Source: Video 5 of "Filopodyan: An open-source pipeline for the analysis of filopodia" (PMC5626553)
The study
The authors built image analysis software that outlines and tracks filopodia and measures fluorescence at their tips and bases. They use it to study the actin regulators ENA and VASP in growth cones of Xenopus laevis retinal ganglion cell axons, grown from embryonic eye explants in culture.

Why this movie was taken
It follows tagged ENA around the time new filopodia form. The growth cone expresses GAP-RFP (membrane marker, used for outlining) and mNeonGreen-ENA. Left panel: apparently the merge, GAP-RFP red and ENA cyan; right panel: apparently ENA alone (colours inferred from the text). Software overlays: magenta, growth cone body boundary; cyan, filopodium; green, tip; yellow-orange, base, or predicted base before a filopodium exists; numbers appear to be filopodium labels. HILO illumination, single plane, one frame every 2 s; clock in min:s, 00:00 to 03:58. Scale bar probably 5 µm (from the 65 nm pixel size and the matching figure).

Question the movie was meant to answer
Where is ENA at the cell edge and in filopodia around the time new filopodia form, and does its level there change?

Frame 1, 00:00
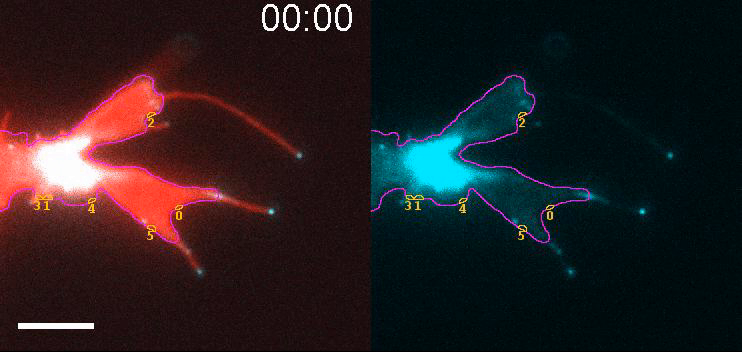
This is the growth cone of a retinal ganglion cell axon, the motile tip that steers the axon by extending and retracting filopodia, thin membrane fingers supported by bundled actin. In other work, ENA/VASP proteins gather where actin barbed ends meet the membrane, resist capping protein and speed filament elongation (PMC7239657). A filopodium lengthens when polymerization at its tip outpaces the rearward flow of actin. The experiment asks whether ENA is already concentrated at the edge where a filopodium will emerge, and whether its level then changes.

The growth cone is now spread into two lobes joined to a thick central region. Three long filopodia extend from the lobes, each with a compact mNeonGreen-ENA spot at its tip, so ENA is already in place on established protrusions, though one frame cannot show whether they are growing. Fainter ENA puncta also lie along the lowest shaft and at the base of the middle one, and a short protrusion beside site 2 carries a weak tip spot. The intense central ENA signal probably reflects mostly cell thickness, but GAP-RFP is at the display ceiling over much of the body, so it cannot confirm this. The predicted sites 0 to 5 have no tracked filopodia yet; weak ENA patches dot parts of the edge, including near 2 and 5.

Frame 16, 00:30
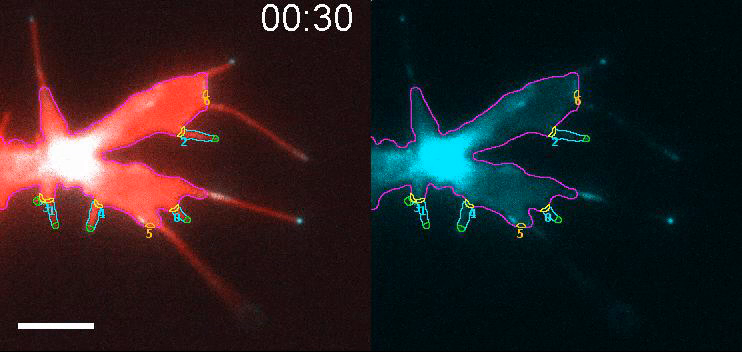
The growth cone is now in a burst of filopodium formation: filopodium 0 appears first, then 1, 2 and 3, and finally 4, while sites 5 and 6 remain unextended. Filopodium 2 grows to roughly 2 µm after the earlier short protrusion beside its site was lost. A weak ENA rim lies along the edge near site 2 shortly before it emerges, which fits recruitment ahead of outgrowth, but the young tips stay faint and the outlines partly cover them, so a rise in ENA is not established.

Among older filopodia, the middle one advances about 2 µm with a compact ENA tip, whereas the upper one barely advances and its tip ENA dims to about half. The lowest lengthens more, yet its ENA spot blurs into a ring as it leaves focus, so dimming there is not loss. Polymerization is probably outpacing rearward flow in the growing ones. A topmost filopodium at the upper lobe's corner and two behind the lobes, with the flap that bears them, all appear between 00:18 and 00:20, so they probably came into the focal plane rather than grew; my count of three missed them.

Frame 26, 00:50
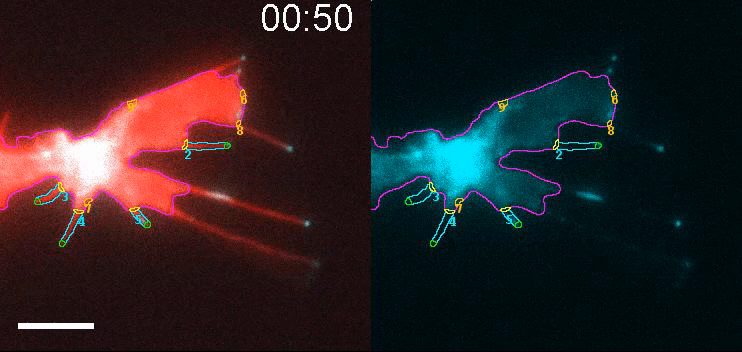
The growth cone is now shifting its protrusion to the upper lobe, whose front moves about 2.4 µm behind a broken ENA rim while the lower lobe draws back roughly 1 µm. The upper long filopodium loses about half its exposed length, mostly because the lobe advances along it; its tip retreats only about 1 µm and keeps its ENA spot.

Site 5 gives the clearest case so far for ENA arriving first: an ENA patch sits at the edge before filopodium 5 emerges there and grows to about 1 µm. Filopodia 2 and 4 lengthen modestly. Filopodium 1 probably merged sideways with 4, and filopodium 0 with the long shaft sweeping past it.

That lowest shaft regains a compact ENA tip on returning to focus, confirming that its earlier dimming was not loss. ENA at the middle filopodium's base stays put as the lobe withdraws, possibly marking an adhesion. The rear filopodium blurs and disappears, probably by leaving the plane.

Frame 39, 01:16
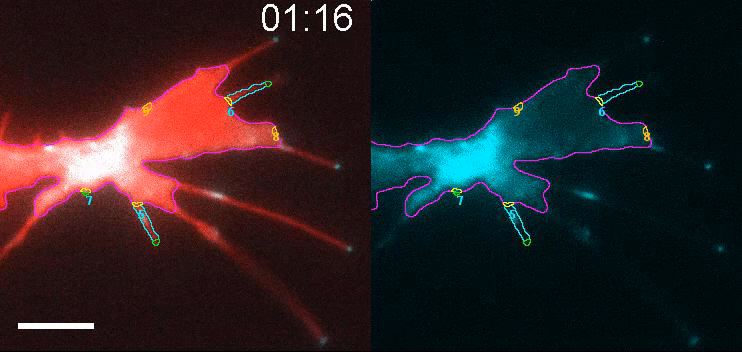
The growth cone now advances by extending filopodia and filling the spaces between them with membrane, probably by branched actin assembly in the lobe. The upper lobe's front corner moves about 2.3 µm along the upper long filopodium, while its membrane spreads over filopodium 2. An ENA spot at the inner edge of this veil starts behind filopodium 2's tip and travels forward more than 3 µm as the gap closes, so it probably marks the advancing edge. Filopodium 4 shortens, and a similar veil then covers sites 3 and 4. A long rear filopodium reappears there almost at full length, supporting its earlier exit from the plane.

Filopodium 6 emerges from the ENA-lined front at about 00:52 and reaches about 3 µm before shortening slightly; filopodium 5 nearly triples, then stalls. ENA preceded 6, but its tip is too faint and outlined to show a rise.

The upper and middle long filopodia each advance about 3 µm with ENA at their tips, so polymerization probably exceeds rearward flow again. The middle one's basal ENA patch stays put, consistent with anchorage, and a second patch settles at the upper one's root by about 01:08. The lowest swings rearward and refocuses longer, with a new ENA patch on its swollen shaft.

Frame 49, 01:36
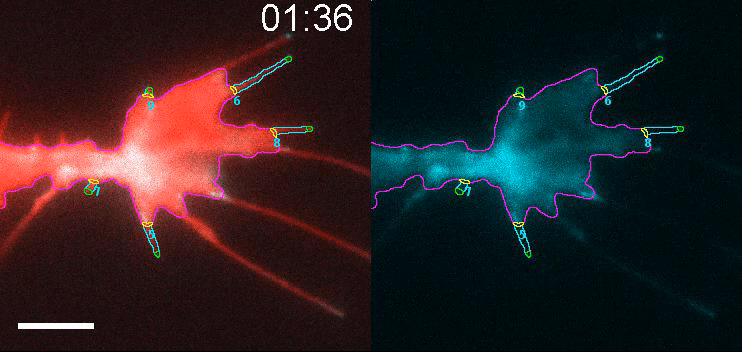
The growth cone is now moving its bulk forward and consolidating behind: the ENA-bright central mass dims and spreads into the lobes while the neck narrows toward an axon shaft and the rear flap collapses. This shape change makes thinning of the centre the likely reason for the lower ENA signal, although GAP-RFP stays at the display ceiling there and cannot test it.

The cleft between the lobes fills with a veil that advances along the middle long filopodium. By 01:36 its ENA-lined edge reaches the basal ENA patch, which has stayed almost fixed, strengthening the case for an adhesion. Similar spreading covers filopodium 5's base; its exposed length falls although its tip advances.

Filopodium 8 emerges at about 01:20 and reaches roughly 2.4 µm; 9 emerges at about 01:30. A faint ENA patch precedes 9, but the overlays prevent a firm reading. Filopodium 6 appears shorter, probably partly through defocus, then reaches about 4 µm. The upper and middle long filopodia grow out of the field, so their lost tip spots do not mean ENA left. The topmost filopodium stays in view with its ENA tip and stops advancing by about 01:34.

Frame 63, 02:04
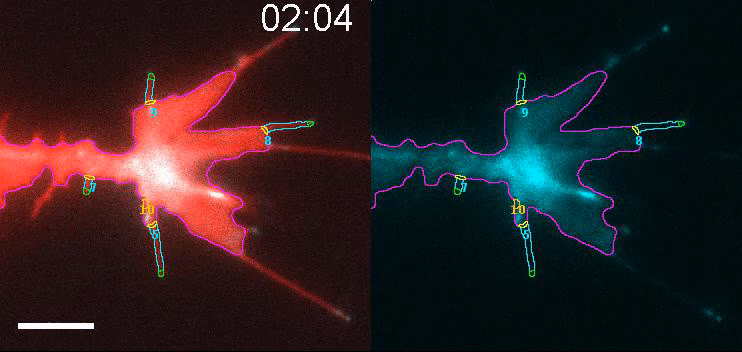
The growth cone is now splitting into narrower fingers while its lower side spreads. The upper lobe collapses toward its filopodial axis and its cleft with the middle lobe deepens by about 2 µm. Central ENA dips until about 01:50 and then recovers, perhaps as membrane and cytoplasm return to the hub.

The topmost filopodium gives the clearest view of a changing ENA level. Its ENA tip stays nearly still until 01:58. Filopodium 6 swings against its shaft and zips to it by 01:54, bringing ENA spots close behind the tip. The tip then starts forward at about 02:00, and by 02:04 its ENA signal has nearly doubled without the spot changing width, so better focus does not explain it. In other Xenopus retinal growth cones, merging filopodia often precede re-extension and supply ENA to the stalled tip (PMC11006392).

Meanwhile an ENA-lined veil fills between the lower long filopodia, advancing about 4 µm along the lowest, whose tip barely moves. The stationary ENA patch becomes a bright streak inside this veil, gaining contrast against it, while the middle shaft fades from its outer end inward, probably by leaving focus.

Filopodium 5 extends about 1.3 µm; 9 lengthens by tip advance and edge withdrawal; 8 lengthens mainly by withdrawal. ENA near predicted site 10 overlaps filopodium 5's base, so its role is unclear.

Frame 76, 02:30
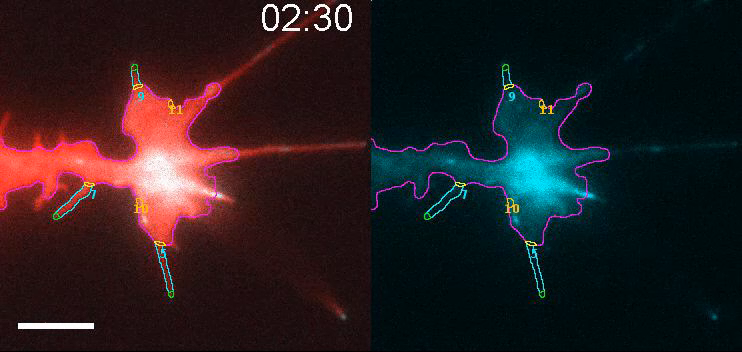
The growth cone is now withdrawing its front while its flanks spread sideways. The lower lobe draws back about 3 µm and the middle one about 2 µm. Central ENA brightens modestly, probably as cytoplasm pools there, though GAP-RFP is at the display ceiling and cannot exclude recruitment.

The long filopodia do not retract with their lobes. The topmost one's brightened ENA tip advances about 3 µm at a steady pace and leaves the field by about 02:28, while a swelling near its base moves rearward, probably with retracting membrane or actin flow. The lowest keeps its ENA tip nearly fixed as its shaft bows and leaves focus, suggesting a tip attachment. The ENA streak also holds, now projecting past the receding edge, as an anchored root would. A second ENA patch, on the upper long filopodium's shaft, likewise stays in place as the middle lobe withdraws from it.

Filopodium 8 reaches about 5 µm, then disappears between 02:16 and 02:18, probably by joining the upper long filopodium's shaft, which gains extra ENA spots in that step. That filopodium's outer end comes just inside the field by 02:30. Filopodium 7 grows from the neck to about 3 µm. Membrane follows filopodium 5's advancing tip, leaving the ENA patch at site 10 behind; no filopodium has emerged there or at site 11.

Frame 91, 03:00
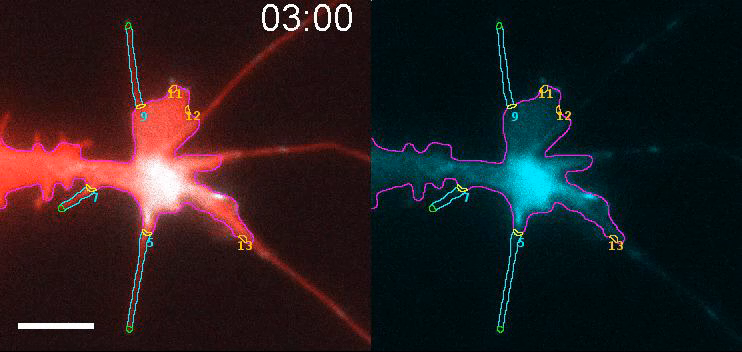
The growth cone is now pulling its body into a compact hub while its filopodia keep growing. Filopodium 5 nearly doubles to about 6.5 µm, mostly before 02:50. Filopodium 9 goes from about 1.3 to 5.4 µm, with tip advance contributing roughly twice as much as edge withdrawal. Polymerization therefore probably exceeds rearward flow, although overlays hide any tip ENA change. The upper long filopodium's end draws back about 0.5 µm, then bends and extends out of the field from 02:42.

Site 10 does produce a filopodium, near the earlier ENA patch; it reaches about 1.8 µm by 02:48 and is gone two seconds later, too fast for ordinary retraction, so it probably left the plane. At site 11, the edge advances by 03:00 with a small ENA spot just beyond it, possibly a filopodium starting.

The lowest filopodium's tip holds until about 02:40, then leaves the field as its shaft refocuses and straightens, probably releasing slack. A curved stub growing out of the ENA streak meets this shaft by 02:50, while a second strand runs from the shaft to the hub. The stub may be the middle filopodium, which earlier left directly from the streak, returning to focus and joining the lowest. Membrane then spreads quickly along the joined shaft, enclosing the still-fixed streak.

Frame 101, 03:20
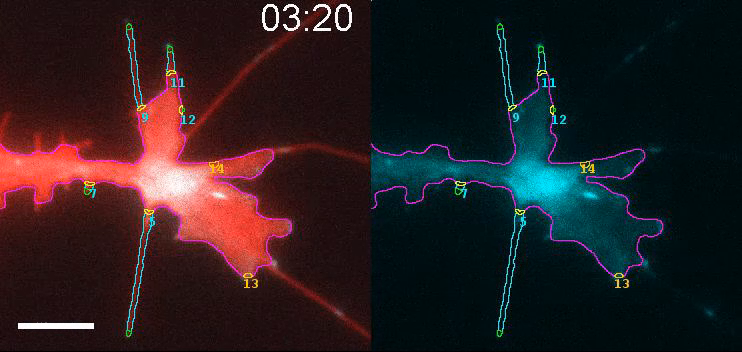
The growth cone is now moving material from its compact hub back into a spreading lower veil: the lobe around the lowest filopodium fans out sideways from a narrow strip, its front advancing about 2 to 3.5 µm, while central ENA dims. Branched actin assembly probably drives the veil, behind a weak, patchy ENA edge. The ENA streak stays fixed inside it, again behaving like an anchored root. Membrane also advances about 3.4 µm along the upper long filopodium's shaft, approaching the second ENA patch, which is still where it was when the middle lobe withdrew.

Site 11 strengthens the case for ENA arriving first: the small edge spot seen at 03:00 persists, then filopodium 11 grows from it by 03:10 to about 1.6 µm, while the lobe tapers toward its base. ENA stays at the tip, but the outline prevents judging a rise.

Filopodium 9 stalls; 5 gains exposed length mainly because its root narrows and recedes. Filopodium 7 shortens from about 2 to 0.4 µm in the last six seconds, by retraction or partly by leaving focus. Sites 12 to 14 produce no clear filopodium.

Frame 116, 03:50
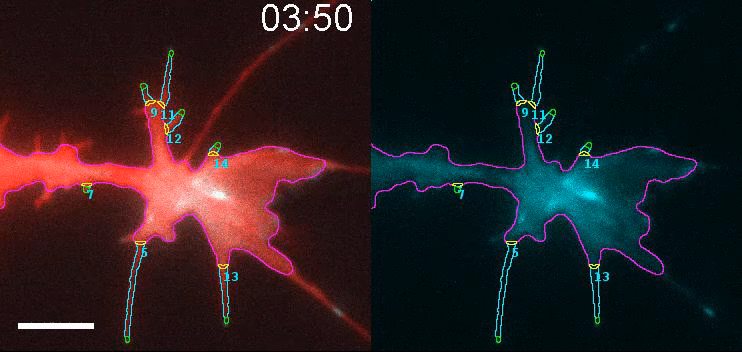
The growth cone is now turning away from its upper lobe: that lobe shrinks to a thin stalk while the middle and lower lobes merge behind a new veil. The veil fills the cleft between them, advancing about 4 µm with faint ENA along its edge, probably by branched actin assembly.

Filopodium 9 collapses from 5.3 to about 1.2 µm as its tip retracts with increasing speed, so rearward flow probably now exceeds polymerization. Filopodia 11 and 12 lengthen mainly because the lobe recedes from nearly fixed tips, possibly adhered; ENA seen past 11's outline suggests its true end was missed.

Filopodium 13 instead grows by tip advance, about 3 µm, fastest at first and stalling by 03:40. Filopodium 14 emerges around 03:44. ENA preceded neither clearly. Membrane spreads about 2 µm along 5, shortening its exposed shaft.

The fixed ENA streak reads slightly brighter and longer as the old hub dims, but the lamella on both sides of it brightens by more, so its contrast falls. Cytoplasm spreading forward around the streak explains this better than new ENA joining it.

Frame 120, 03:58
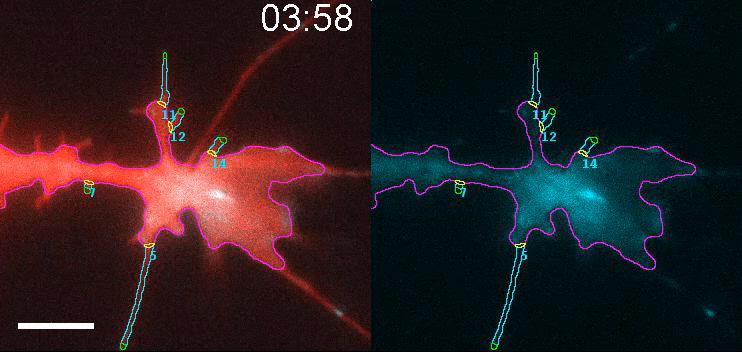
The growth cone is now finishing the collapse of its upper-lobe side while its forward veil creeps on. Filopodium 9 is absorbed into the stalk's rounded end by 03:58, completing the retraction. Filopodia 11 and 12 persist on the stalk; only their outlines drop out at 03:56. An ENA spot beyond 11's outline at 03:54 confirms that its true end was missed.

Filopodium 13 still has a faint ENA-tipped end at 03:56, beyond its shortened outline, then fades within two seconds to a blurred stump, probably by leaving the plane because retraction would be too fast.

An ENA-lined edge between the middle and lower lobes advances about 1 µm while the lower lobe's end draws back about 0.6 µm. The lowest shaft's outer ENA spot stays fixed, consistent with local anchorage. Filopodia 5 and 14 each extend about 0.5 µm. The central ENA streak holds its position and loses only about a twentieth of its brightness, so it persists as a stable structure while the stalk beside it collapses.

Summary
The growth cone explores by polymerizing actin in filopodia, spreading membrane between them, and withdrawing unused lobes. ENA marks the tips of long filopodia and parts of the edge throughout.

At 00:00 it has two lobes and three prominent ENA-tipped filopodia. New filopodia appear by 00:30, and several are later overtaken by membrane or probably merge. From 00:50 to 01:36 the upper lobe and cleft advance, while the neck behind narrows toward an axon shaft. By 02:04 the front is divided into fingers, and the topmost filopodium resumes growth after filopodium 6 zips to it. By 02:30 the lobes are retreating while long filopodia persist. Filopodia 5 and 9 lengthen strongly until 03:00 as the body compacts. The lower veil then spreads (03:20), the upper lobe shrinks to a stalk, and filopodium 9 collapses by 03:58.

Individual filopodia therefore grow, stall or retract partly independently of their lobes, probably reflecting the local balance between tip polymerization, rearward flow and adhesion. The molecular forces themselves were not observed.

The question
Partly. ENA forms spots at the tips of established filopodia (00:00, 01:16) and patchy rims along spreading edges. It was present at the edge before filopodia 5 (00:02 until emergence near 00:40), 6 (from 00:52) and 11 (03:00–03:10) emerged; the evidence at 2 and 9 is weaker, and 13 and 14 show no clear precursor. ENA near site 10 overlapped another filopodium's base.

ENA can therefore precede outgrowth, but not every site with ENA clearly produced a filopodium. Whether its level rises at new filopodia is unresolved: young tips are faint, outlines cover them, and GAP-RFP is clipped over much of the body. One established tip does show a rise. The topmost filopodium's ENA nearly doubles at unchanged spot width between 01:56 and 02:04, as the stalled tip begins a 3 µm advance. Measurements on raw images, normalized to GAP-RFP and aligned to emergence, would settle the rest.

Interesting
First, an ENA patch at the middle filopodium's base stays nearly fixed from 00:00 to 03:58 as membrane spreads and withdraws around it, and a second, at the upper long filopodium's root, holds from about 01:08 to 03:18. While outside the body, the first is far richer in ENA than the shaft beyond it, with GAP-RFP less than twofold higher, so thickness alone does not explain it. Ena/VASP proteins also gather at focal adhesions in other cells (PMC7239657). I am confident of the positions, less of the identity: adhesion or anchored bundle root. Imaging paxillin or vinculin with actin, and ablating a patch, would test this.

Second, the topmost filopodium restarts within about six seconds of merging with filopodium 6, whose ENA spots lie just behind its tip. Merging often precedes re-extension in these growth cones (PMC11006392), but one event cannot show that delivered ENA drives it. Photobleaching ENA in the joining filopodium would test that.

Third, membrane repeatedly advances along existing shafts (01:36, 02:04, 03:20), so filopodia may guide veil spreading. The pattern is clear; cause is uncertain. Cutting single filopodia or inhibiting Arp2/3 would separate the possibilities.

